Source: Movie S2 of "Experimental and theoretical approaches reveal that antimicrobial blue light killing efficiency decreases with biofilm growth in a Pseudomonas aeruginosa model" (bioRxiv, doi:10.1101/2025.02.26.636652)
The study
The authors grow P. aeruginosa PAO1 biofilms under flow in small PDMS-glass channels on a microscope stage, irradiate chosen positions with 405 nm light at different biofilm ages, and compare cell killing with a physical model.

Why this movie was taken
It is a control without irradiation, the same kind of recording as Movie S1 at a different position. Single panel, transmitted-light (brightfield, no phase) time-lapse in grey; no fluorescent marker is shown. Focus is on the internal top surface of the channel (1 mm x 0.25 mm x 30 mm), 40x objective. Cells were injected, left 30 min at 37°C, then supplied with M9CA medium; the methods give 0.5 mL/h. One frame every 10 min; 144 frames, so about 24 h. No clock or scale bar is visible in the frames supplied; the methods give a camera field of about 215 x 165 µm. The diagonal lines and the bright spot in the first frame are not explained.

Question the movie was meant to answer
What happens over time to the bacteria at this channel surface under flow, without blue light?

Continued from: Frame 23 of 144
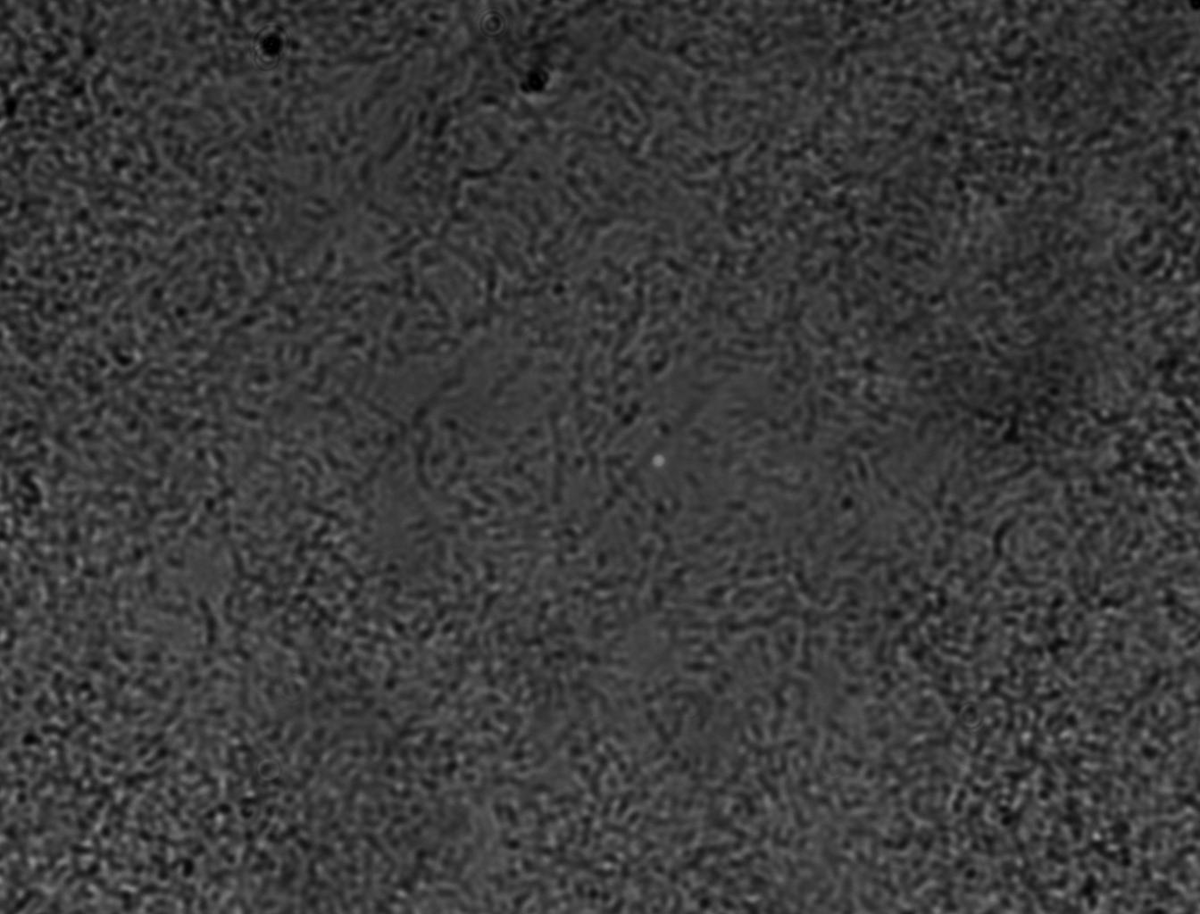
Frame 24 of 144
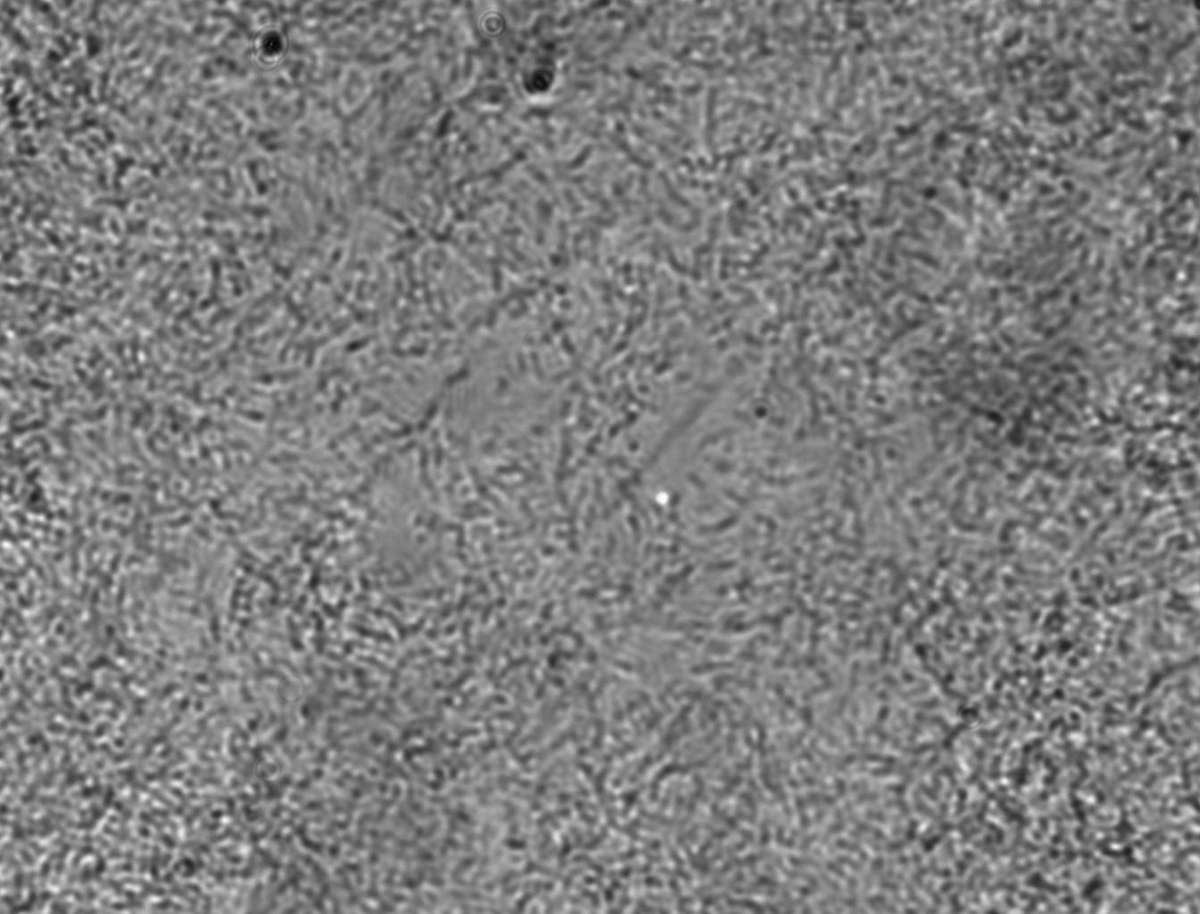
PAO1 keeps closing its loose, almost confluent layer while many cells change neighbours. The dimmed previous frame hides the step itself, but compared with frame 22 the remaining open area has roughly halved in 20 minutes, so cover is still rising. Small bare pockets persist near the centre, and a diagonal line shows through one of them. Once the small sideways movement of the field is allowed for, a good part of the pattern of rods matches the previous frame, so turnover over 10 minutes is partial rather than complete.

At the right, a curved dark row has gone and other short rows lie nearby, so contacts in this crowded flank are still breaking. Left of centre, dark rod-like segments now run in a broken row parallel to the diagonal lines. Cells may be following a surface feature, but the feature's own contrast could mimic this.

The interval is shorter than a generation, so pilus-driven crawling, with some exchange with the flow, probably explains much of the reshuffling, while cells dividing asynchronously add to the cover. Matrix may be accumulating, but it has not visibly locked the layer.

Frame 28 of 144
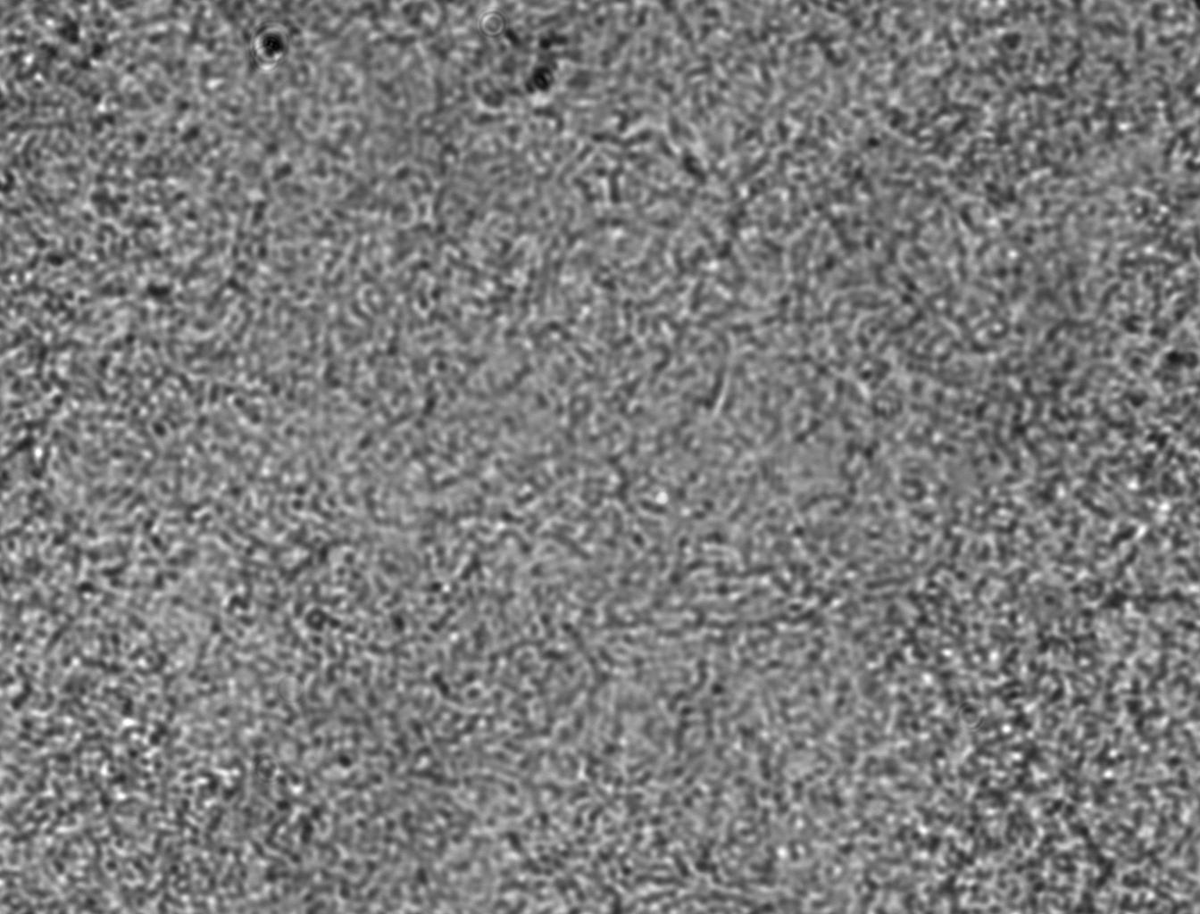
PAO1 closes the last bare pockets in the centre and begins to build upward from its crowded flanks. Over these 40 minutes, rods fill the central openings gradually; the diagonal surface feature still shows through at frame 26, fades at 27 and is obscured by 28. Roughly one division could fit here, so growth within the layer probably supplies much of the infilling, with crawling and attachment from the flow adding to it.

The texture of short, mixed bright and dark marks spreads from both flanks toward the centre. Overlapping or tilted rods would scatter light this way. Less light now also passes through the whole field than through the bare channel, and both flanks hold back more than the centre, about 4-5% against 2-3%. This is the first sign that the flanks carry more biomass per area, as a second layer would, although slight focus changes could still alter the grain. Biofilm on the opposite wall lies in the same light path.

The slanting lower-right row ending at a ringed body keeps its course through frame 27, then is lost in the crowd. This again fits a favoured route or a more stable cluster, while rods around it still rearrange. Matrix locking remains unproven.

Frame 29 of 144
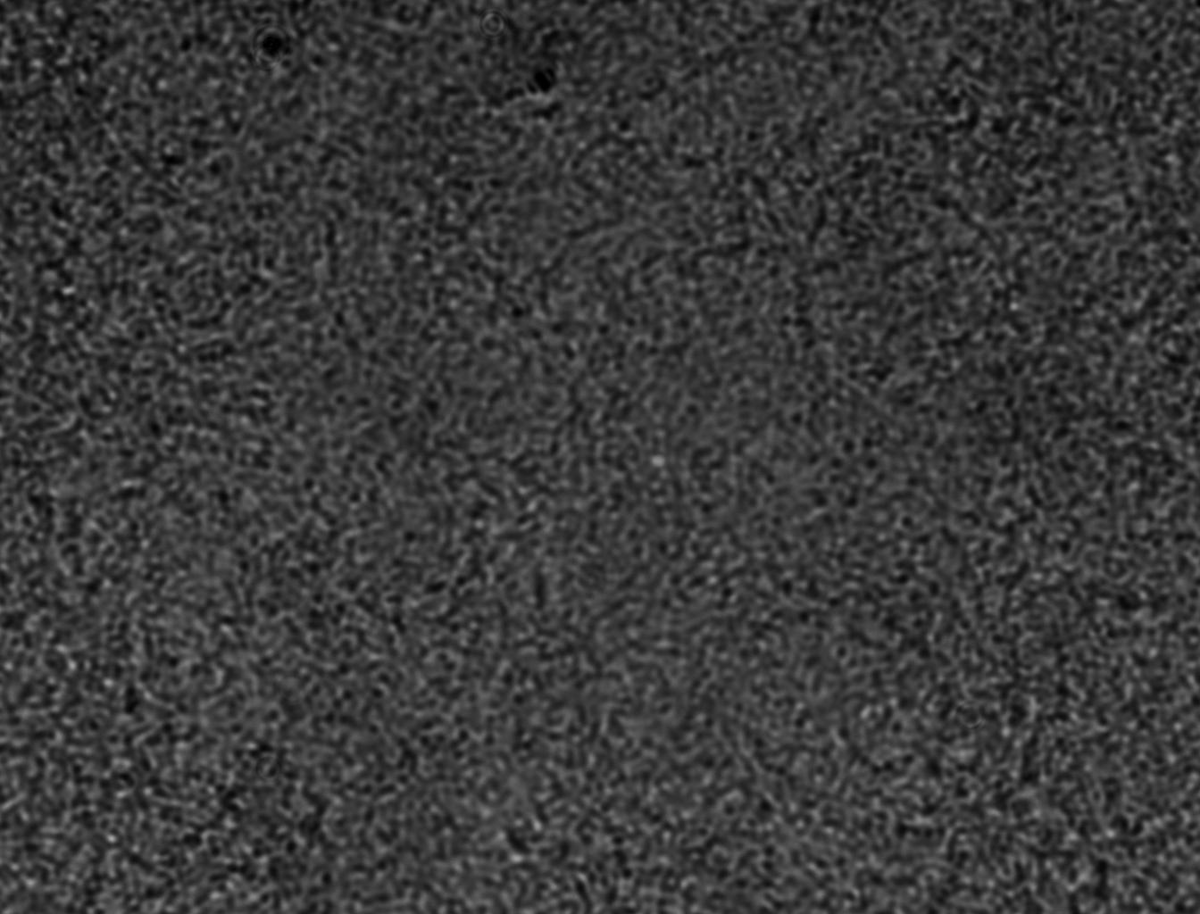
PAO1 keeps its closed but loose layer on the channel ceiling, with no bare pockets I can recognise. Rods that could still be traced in rows at frame 28, including the nearly horizontal one right of centre and the short slanting one in the upper centre, are no longer distinct. Only a minority of the fine pattern matches the previous frame, so cells are probably still changing neighbours, or being covered by others, faster than division alone would allow in 10 minutes. The field has moved by much less than a cell width, so a shift does not explain it.

The centre remains somewhat smoother than the flanks, by about the same margin as before, so a second layer is still more likely at the sides. The dimmed frame comes from a different lighting condition that alters contrast and may exaggerate the turnover; it gives no measure of added biomass. Matrix locking is still not evident.

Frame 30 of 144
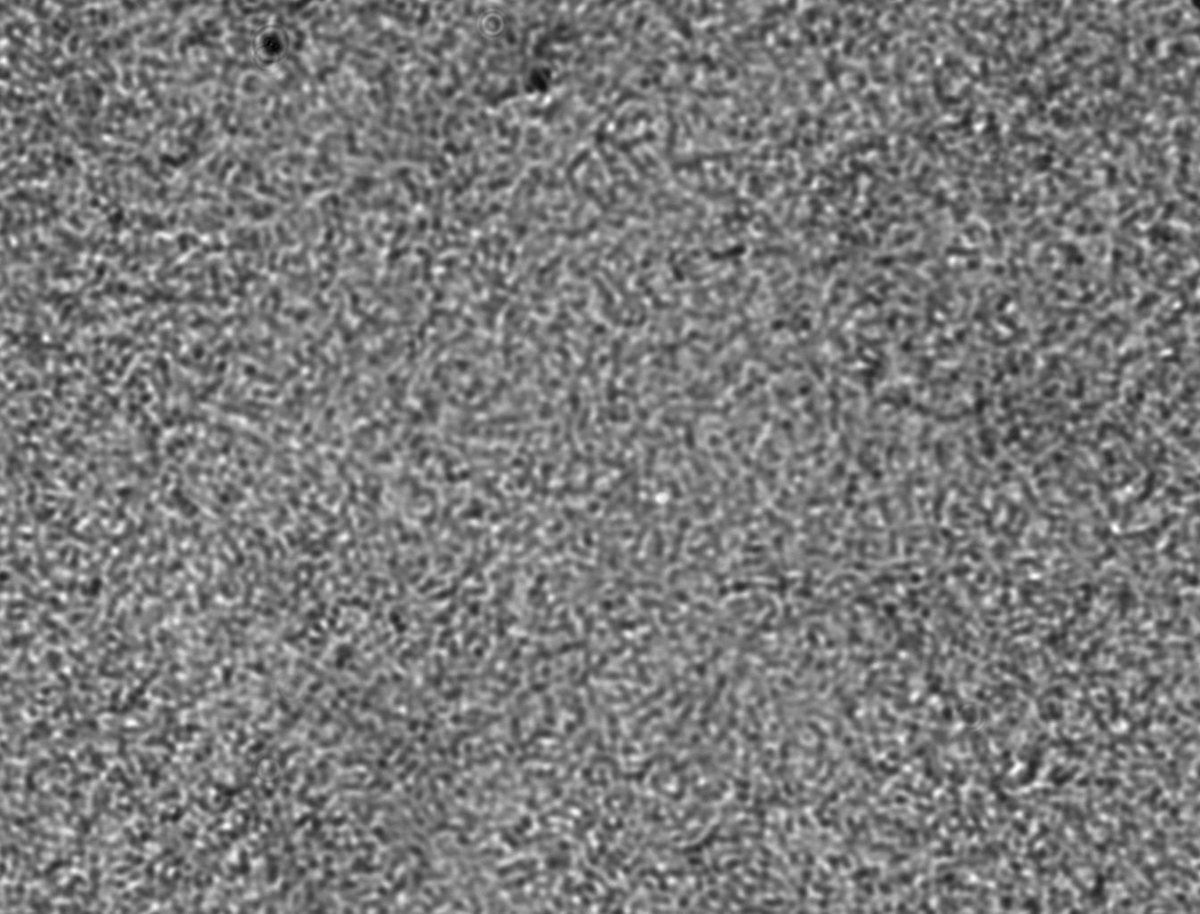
PAO1 keeps its closed layer on the channel ceiling without locking its cells in place, though turnover over these 10 minutes is incomplete. The field shifted sideways by about a rod's width, and once that is allowed for a substantial part of the fine pattern of frame 29 can still be matched, slightly more in the centre than in the flanks. Compared with frame 28, only about a quarter remains. Cells are therefore probably still crawling past one another or shifting above the first layer, over tens of minutes. In so crowded a layer, small changes in overlap or tilt could also alter the pattern without much travel.

Restored illumination accounts for the stronger contrast, not new biomass. The flanks are still coarser than the centre, which fits more overlapping or tilted rods there. Across the bright frames on either side of the dimmed one, the transmitted light has fallen slightly further, as continued thickening would cause.

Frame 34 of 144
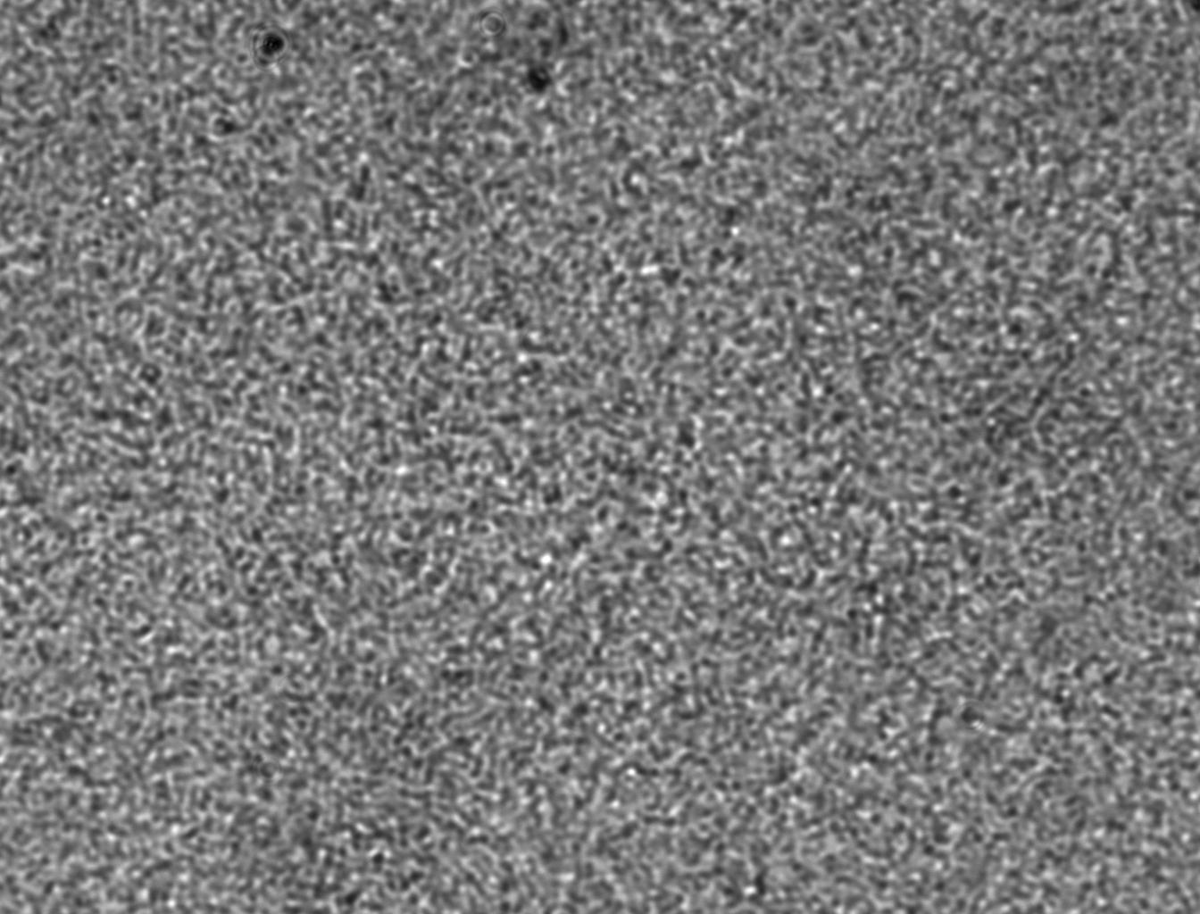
PAO1 is probably turning its closed layer into a more uniformly crowded, overlapping one, as the centre loses its difference from the flanks over these 40 minutes. The centre is still smoother at frame 31, becomes patchier at 32 and is as grainy as its surroundings by 33-34, with short bright and dark marks throughout. The outermost flanks meanwhile begin to soften, as if they pass through the same sequence ahead of the centre: sparse rods, coarse overlapping rods, then a blurred stack. Roughly one division could fit, and daughters with no free surface left would be pushed upward, with crawling adding to the mixing.

The rows right of centre at frame 30 are lost, and less of the fine pattern carries over from frame to frame than before closure, so cells are probably still exchanging places or being covered. Transmitted light falls by about 1.5% in this interval, which fits added biomass. A slight focus change could also even out the texture, but it would not by itself explain the steady light loss.

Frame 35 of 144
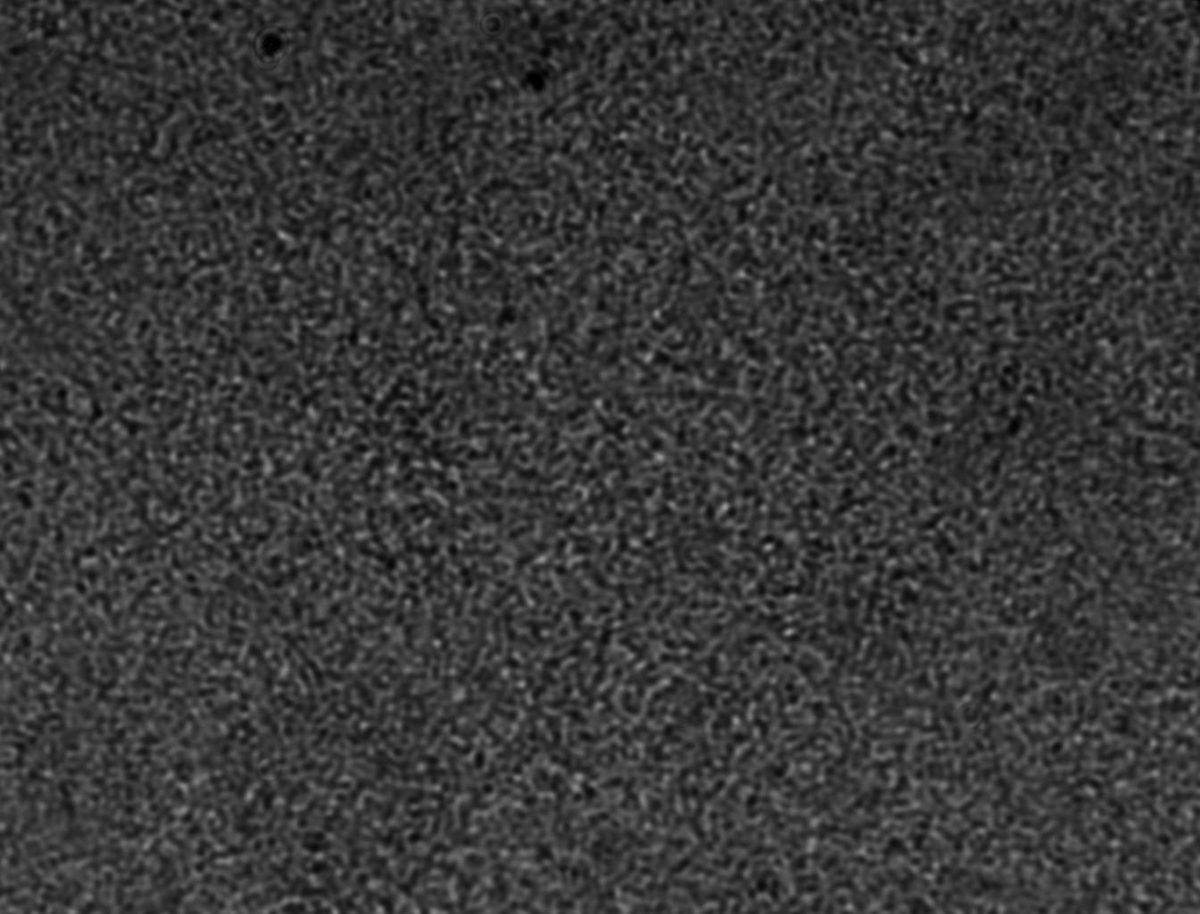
PAO1 keeps its crowded, closed layer on the channel ceiling, with no bare surface reopening over these 10 minutes. Little of its fine pattern can be matched to the previous frame: the short bright mark above the centre and the dark rod-like mark in the upper left are no longer recognisable, although the field barely moved. Cells are therefore probably still shifting past or over one another, so matrix has not visibly fixed the upper part of the layer. Small changes in tilt or overlap could produce much of this, and cells beneath may already be held.

The dimming has now come every sixth frame since frame 5, about hourly, which fits an acquisition cycle rather than a rhythm in the biofilm. The lighting differs in these frames, so part of the apparent turnover, and any change in biomass, cannot be judged from this one. The grain remains similar in centre and flanks, consistent with uniform crowding.

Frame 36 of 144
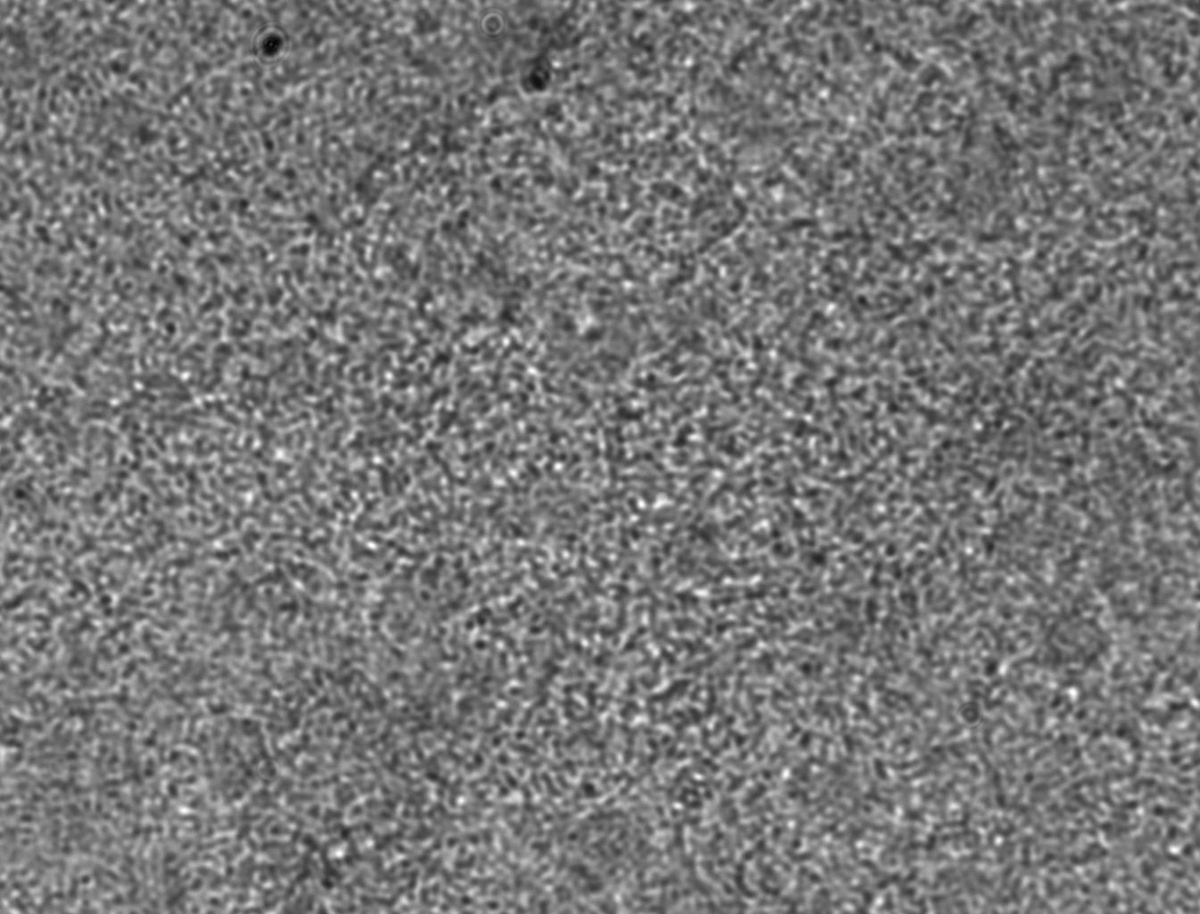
PAO1 keeps its closed, crowded layer on the channel ceiling while most of the fine pattern turns over again. The curved and short rod-like outlines seen below the centre at frame 35 have no match now, so cells there are probably still sliding past, tilting over or covering one another. Only about a third of the pattern carries over, similarly on left, centre and right, so no region is yet clearly held. A few marks seem to keep their sites, but chance matches are likely in so dense a texture.

Softer, low-contrast areas interrupt the grain, notably toward the lower left and lower right. Cells stacked away from the focal plane could blur it this way, but uneven focus could too. The returning illumination explains the stronger bright marks. Compared with the last normally lit frame, 20 minutes earlier, about 1% less light passes through, so biomass is probably still being added while the layer churns.

